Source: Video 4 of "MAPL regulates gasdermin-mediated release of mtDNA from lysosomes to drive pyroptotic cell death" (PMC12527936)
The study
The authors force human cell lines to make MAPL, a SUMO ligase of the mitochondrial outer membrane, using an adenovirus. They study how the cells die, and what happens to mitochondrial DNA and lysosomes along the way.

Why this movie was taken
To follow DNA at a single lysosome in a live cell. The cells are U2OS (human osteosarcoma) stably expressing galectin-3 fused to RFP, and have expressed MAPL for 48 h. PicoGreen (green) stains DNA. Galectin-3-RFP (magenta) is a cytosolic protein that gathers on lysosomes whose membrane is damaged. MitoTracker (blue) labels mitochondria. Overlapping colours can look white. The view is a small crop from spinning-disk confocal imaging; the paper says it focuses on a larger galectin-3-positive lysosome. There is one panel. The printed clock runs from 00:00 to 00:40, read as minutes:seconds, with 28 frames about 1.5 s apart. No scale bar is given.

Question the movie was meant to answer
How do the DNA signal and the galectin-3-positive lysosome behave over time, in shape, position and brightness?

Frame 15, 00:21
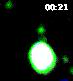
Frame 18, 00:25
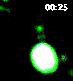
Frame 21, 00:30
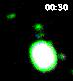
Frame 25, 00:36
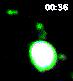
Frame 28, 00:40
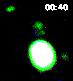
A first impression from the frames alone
MitoTracker-like material sits beside, not on, the inner DNA bead. Seen: from about 00:27 a small MitoTracker-like signal lies on the same side of the inner PicoGreen bead, clear at 00:30 and 00:33, weak at 00:37-00:39 and present again at 00:40. The brighter end bead lacks it. Inference: a mitochondrial remnant may travel with the DNA, or a tiny polarised mitochondrial fragment may dock at this lysosome. The first would suggest the DNA is leaving together with mitochondrial material; the second would suggest the bead is mitochondrial DNA still outside the lysosome and arriving. The movie cannot give direction.

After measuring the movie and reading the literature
Faint mitochondrial-dye speck beside DNA near a damaged lysosome
In one movie of one damaged lysosome, a very faint speck of mitochondrial dye lies to one side of a DNA bead just outside it for the last 13 seconds; whether it is mitochondrial material, and whether it is leaving or arriving, is untested.

First, what is missing. No test here can say that the speck is mitochondrial, or which way it moves: that needs inner-membrane, TFAM and lysosome-membrane markers, dye controls, a z-stack and repeats. Continuous tracking from the lysosome was tried and did not show exit. Everything below concerns one arm of one lysosome in one movie.

When MAPL is forced on, mitochondrial DNA reaches lysosomes, some lysosomes break, and the authors use this movie as evidence that DNA leaves. The first reader saw mitochondrial dye beside the inner DNA bead of the second arm.

The signal is there. In 10 of 10 frames from 00:27 it lies left of that bead. Averaged on the bead it reaches 29 grey levels, against 4.5 on the other side; simulated compression gives at most 12.3. The brighter end bead lacks it and free DNA beads show no steady side. The limits are real. Individual frames mostly overlap the single-frame null of 20-50. My injected control came back only weakly (12.5-20.6). Weaker blue excess precedes 00:27, and frame 18 has it on the wrong side. The offset correlates with bead motion (r=-0.77), although lag cannot explain its steady mean.

The merged movie conceals one important fact. Its lysosome is nearly saturated in all channels, but the published MitoTracker stills show two foci in 5 of 5 times, a wisp toward the bud in 2 of 5, and the speck in the one still within the window. I infer, at about 45%, that the speck belongs to the lysosome's own MitoTracker-positive content or arm. Against this, the wisp is not clear at 9 and 10.5 s, and other galectin-3-positive lysosomes in Fig. 6d almost lack MitoTracker. An outside fragment entering focus (25%) or dye or autofluorescence that is not mitochondrial (20%) remain open. The reader's two alternatives therefore cannot be separated, and neither fixes the direction of the DNA.

The paper prints the speck in Fig. 6g but, in the passages read, describes only PicoGreen tubules and puffs. The nearest other work opened shows leaky lysosomes with mtDNA and mitochondrial remnants after PLD3 loss, and MitoTracker-positive vesicles entering lysosomes. What remains new is small: the side-by-side position of the two signals outside one damaged lysosome. Videos 1-3 cannot test it.

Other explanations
1. Small outside mitochondrial fragment or vesicle docking, or moving into the focal plane (about 25%). For: it becomes clear only at 00:27 beside, not on, the bead; MitoTracker-positive vesicles exist. Against: no approach seen in the plane; early wisp at the same pole.
2. Dye or autofluorescence that is not mitochondrial (about 20%). For: the disc is near saturation in all three channels; Fig. 6d lysosomes almost lack MitoTracker, so this one is unusual; no unstained control. Against: two foci, unlike the uniform RFP and PicoGreen discs.
3. Compression ringing (about 4%). Registered null at most 12.3 versus 29, with the limits listed under observation.
4. Lag between channels or misregistration (about 4%). Evidence for: offset correlates with incoming bead motion, r=-0.77, n=9; bead position enters both terms, so part is expected. Against: mean offset about -3.7 px although mean bead motion is near zero; blue fringes are at opposite poles rather than on one side.
5. Bleed-through (about 2%). The brighter end bead lacks it and red is 3-17 at the speck.

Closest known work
Nearest: PMC12527936 (source, opened), which prints the same lysosome and speck without comment. Beyond it, PMC10209153 (opened): PLD3 loss gives mtDNA build-up in lysosomes, multilamellar bodies often with mitochondrial remnants, more galectin-3 on lysosomes and cytosolic mtDNA by qPCR. Same: leaky lysosomes with mtDNA and mitochondrial remnants. Differs: remnants not seen leaving with DNA in the passages read. What is left as new: only the side-by-side position of MitoTracker-channel signal and a PicoGreen bead outside one damaged lysosome.
PMC7616637 (opened): MitoTracker-positive inner-membrane vesicles, some with mtDNA, enter lysosomes; direction is inward.
PMC11970507 (opened): VPS35-dependent matrix vesicles and mtDNA take different routes; delivery, and tends against joint transport.
PMC12459091 (opened): LRRK2-driven tubules from damaged lysosomes; cargo still unknown.
PMC9640553 (opened): VPS35 and mtDNA removal; delivery only.
PMC11026068: could not be opened.

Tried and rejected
JPEG simulation: single frames inconclusive; registered mean supports a real signal, with fixed block phase and a weakly recovered positive control. Channel lag: correlation found, but does not explain the mean offset. Free-bead control: no steady side in this movie; the same check found only two usable beads in Videos 2-3. Motion coupling: r=0.64 sideways with the inner bead, 0.35 lysosome, 0.05 end bead; vertical 0.75, 0.74, 0.79, so it cannot separate bead-bound from lysosome-bound at n=10. Kymograph: no continuous emergence. The reader's inference that a docked mitochondrial fragment would mean arriving DNA does not follow, since docking of one object does not fix the direction of another.

